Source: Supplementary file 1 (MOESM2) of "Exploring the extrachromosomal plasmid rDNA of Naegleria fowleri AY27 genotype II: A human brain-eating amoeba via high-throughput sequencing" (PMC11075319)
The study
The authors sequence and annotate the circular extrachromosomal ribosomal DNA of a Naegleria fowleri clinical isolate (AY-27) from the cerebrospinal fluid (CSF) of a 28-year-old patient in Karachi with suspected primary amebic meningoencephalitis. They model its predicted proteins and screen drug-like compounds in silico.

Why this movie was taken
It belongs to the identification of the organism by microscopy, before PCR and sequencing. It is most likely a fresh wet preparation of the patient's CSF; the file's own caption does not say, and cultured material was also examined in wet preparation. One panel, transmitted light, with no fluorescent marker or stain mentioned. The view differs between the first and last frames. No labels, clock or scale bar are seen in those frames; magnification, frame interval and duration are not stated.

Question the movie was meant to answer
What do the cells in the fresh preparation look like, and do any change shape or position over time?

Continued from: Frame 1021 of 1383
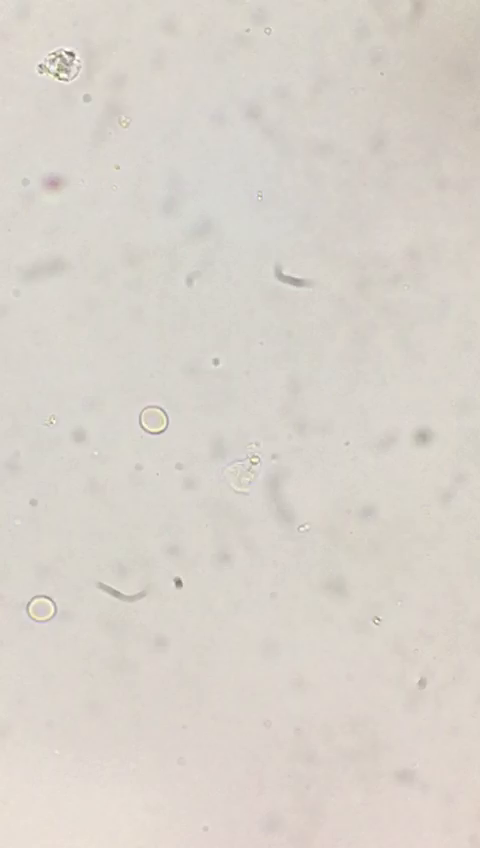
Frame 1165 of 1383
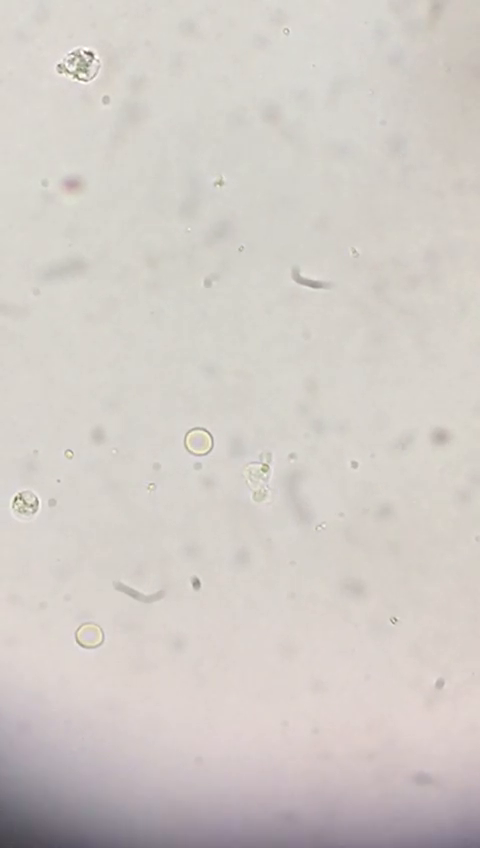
The central cell keeps crawling slowly, with its rear following a front that is being renewed. The broad sheet narrows into a wedge that points downward by about frame 1060. A new rounded lobe then grows from the wedge's tip, leaving a waist between it and a bulging upper part. Actin or pressure may be extending the tip while contraction narrows the cell behind it, as in an amoeba or leukocyte. The refractile inclusion advances about 0.4 of a ring diameter relative to the fixed debris, the small rear lobe staying behind it. This movement runs nearly at right angles to the drift of the rings, so dragging by the flow explains it poorly, though a tethered cell turning about its attachment could carry the inclusion sideways.

A new granular cell enters from the left, travelling with nearby specks and faster than the rings, so it is probably carried by flow. Its round, smooth, pale margin around coarse inclusions fits a leukocyte or a rounded amoeba. The upper cell stays attached.

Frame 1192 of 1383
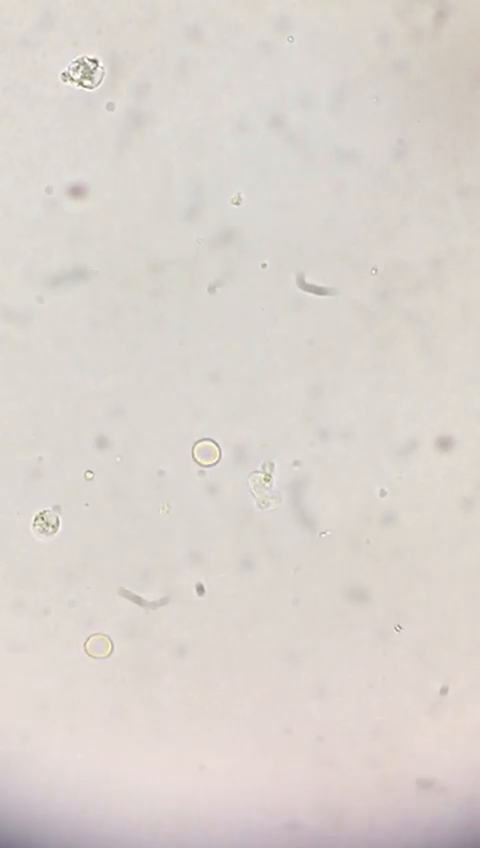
The central cell largely keeps its waisted form while a new protrusion begins. A faint, pale, granule-free fringe appears beside the rounded lower end, on the side toward the blurred rod, by about frame 1183 and is a little wider at the end. It may be the first stage of another lobe, though it is thin enough for focus to affect it. The refractile inclusion and the small rear lobe move slightly deeper toward the body, by about a seventh of a ring diameter, in the same direction as before. Contraction of the rear would do this. The main lower end keeps its place relative to the fixed debris, so over this short interval the rear closes up on a front that has not advanced.

The new granular cell keeps a smooth, round, pale margin as it drifts down and to the right at nearly the speed of small specks, several times faster than the rings. Its inclusions rearrange, probably because it rotates, though internal movement is possible. The small bump now at its upper edge is a stationary, out-of-focus body it has drifted against in the view, not a pseudopod. The upper cell stays attached and unchanged.

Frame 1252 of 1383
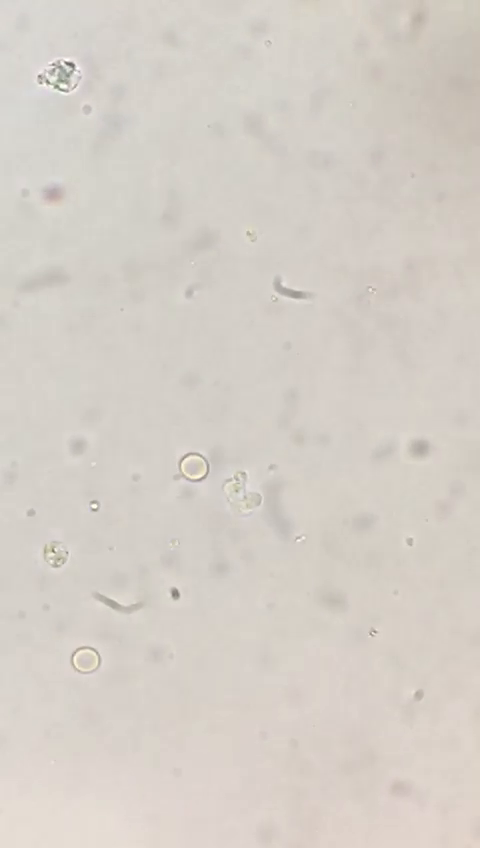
The central cell puts out a rounded side lobe toward the neighbouring blurred rod, and its rear keeps closing up. A faint fringe beside the lower end fills into a distinct lobe by about frames 1204–1222, while the part above narrows and the refractile inclusion becomes less distinct. Actin-driven protrusion with contraction behind it could do this, in an amoeba or a leukocyte, and a bleb is also possible. The lobe points across and partly along the flow, and altered ring rims show that focus changed too. Yet the inclusion and rear lobe advance by about a quarter of a ring diameter relative to the fixed debris, again nearly at right angles to the drifting rings. The cell is therefore moving as well as reshaping, slowly enough that only the fixed debris reveals it.

The drifting granular cell leaves the out-of-focus body behind, confirming that the bump was not its own. It keeps pace with a small refractile body, about three times faster than the rings, so flow carries it. Its pale margin thins and its outline becomes less round, probably through rotation or focus, though real shape change is possible. The upper cell stays attached without clear protrusion.

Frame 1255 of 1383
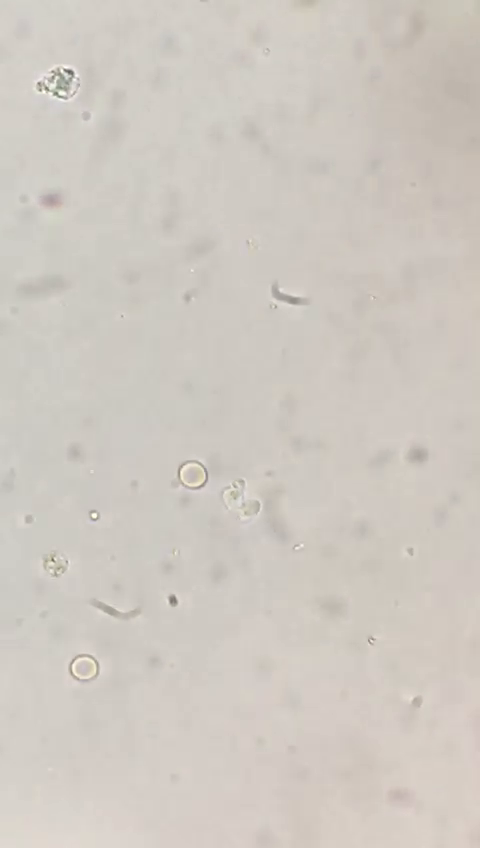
The cells make no convincing active response over these three frames; nearly all the apparent motion is the whole view shifting together. The anchored central cell keeps its rounded side lobe, smooth-edged and in the same position relative to the blurred rod. The lobe is therefore not a one-frame flicker, though a pseudopod, a bleb or a tilted part of a soft body would all persist this briefly. The pale gap between the lobe and the upper part looks slightly clearer by the end, but fine detail across the field softens at the same time, so this is not good evidence that the cell is pinching or moving cytoplasm.

Measured against the fixed debris, the drifting granular cell and the small refractile body move slightly down and to the right together, while the rings barely move, as passive flow predicts. The upper cell stays attached with its coarse inclusions. The interval is too short to test for slow crawling.

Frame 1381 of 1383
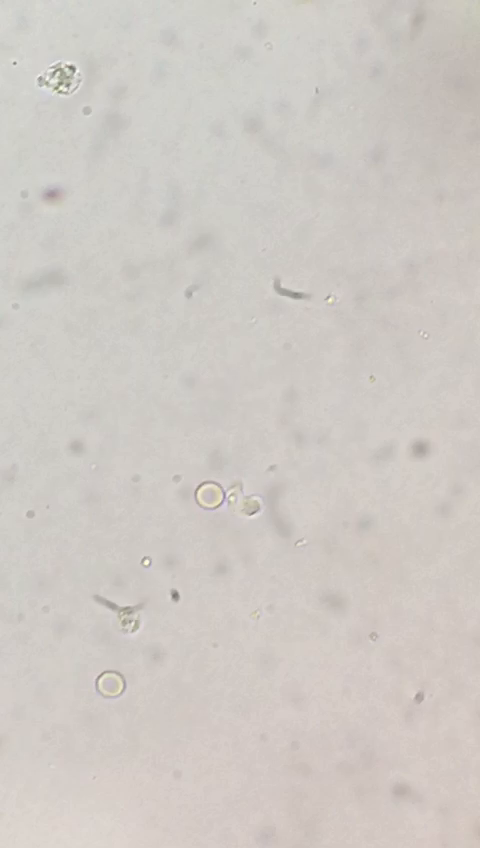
The central cell draws its rear toward its side lobe. The lobe stretches to a blunt point toward the blurred rod and then becomes compact, while the pale region beneath the refractile inclusion shrinks away. The lobe's texture switches between granular and pale as the inclusion switches between dark and bright, so focus controls that texture and it does not show granules streaming in. The lobe itself ends near where it began, but the inclusion and rear lobe advance about a third of a ring diameter relative to the fixed debris. Contraction behind a lobe that is holding its ground would do this, in an amoeba or leukocyte. A soft, tethered body turning in the flow remains possible.

The nearest ring drifts up to the central cell's inclusion-bearing side. As it arrives, its sideways drift falls to about half while its downward drift continues, as expected of a red cell being turned aside by an obstacle. It is not drawn in, and nothing shows capture. The granular drifting cell crosses the V-shaped rod steadily, neither slowing nor engulfing it, so the two probably lie at different depths. The upper cell stays attached.

Near the movie's end, one cell has repeatedly put out lobes and its rear has followed. That suggests living motility, but does not identify Naegleria; PCR and sequencing must.

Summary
In this unstained preparation, flow carries loose bodies past two granular cells at or near the glass. The rings, probably red cells, drift steadily down and to the right; a knobbly cell (frames 124–1021) and a smooth-edged granular cell (late in the movie) move the same way about three times faster. The upper cell keeps its place and coarse inclusions.

The central cell behaves differently. It holds still and compact until about frame 240, then puts out a clear, granule-free lobe (about 265–316), extends it to a thin sheet by 520, and draws its rear up behind by 646. It pauses at 646–724. It then spreads a broad pale lobe that first points partly upstream (about 856–1021), renews its front as a lower lobe by 1165 and a side lobe by 1222, and pulls its rear toward that lobe by 1381. Protrusion by actin or blebbing, with contraction behind, probably explains this; focus changes affect how crisp each part looks.

The cell also travels. Relative to the rods, its refractile inclusion moves about 1.7 ring diameters between frames 235 and 1381, roughly 13 µm if the rings are red cells. Fixed debris shifts by no more than about a tenth of a ring diameter in the same measurement.

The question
The movie largely answers it. Most cells are rounded and granular, with smooth or knobbly margins, among pale-centred rings. One cell clearly changes both shape and position, in steps of front first and rear after, as slow crawling would. The drifting cells change position passively; their changing outlines fit tumbling. The upper cell shows no movement of its own.

The frames do not identify *Naegleria*. The cell is about 13 by 10 µm on the red-cell scale. A separate report on a Karachi CSF wet preparation, labelled A-27 and perhaps related, describes trophozoites of 12–15 µm with eruptive pseudopods, and warns that motile macrophages are hard to tell apart (PMC11614516). Neutrophils crawl too. The frame interval is unknown, so speed cannot be compared, and no nucleus is resolved.

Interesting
First, the inclusion's path bends. It goes down and right, with a component along the flow, until about frame 880, then down and left, nearly at right angles to the drifting rings. Together with the lobe that pointed partly upstream, this argues against simple drag; a tethered cell turning could contribute. Confidence in active crawling is moderate to high. Stopping the flow, or adding an actin inhibitor, would test it.

Second, the cell keeps a polarity. The inclusion stays near the rear throughout, and from about frame 580 a small pale lobe sits behind it. In other work the *N. fowleri* uroid is a cluster of rounded bulges (PMC10558758), but leukocytes trail a uropod. The inclusion never visibly empties and refills, so a pulsing contractile vacuole is unlikely; a granule, lipid droplet or ingested particle fits better. Confidence is moderate for the lasting rear and low for its identity; phase imaging with DNA and lipid stains would help.

Third, the knobbly cell keeps projections all around while drifting. It could be a crenated red cell, a dying leukocyte or a damaged amoeba. Confidence in its identity is low; a viability dye, leukocyte markers and a *Naegleria* antibody on the same preparation would separate these.

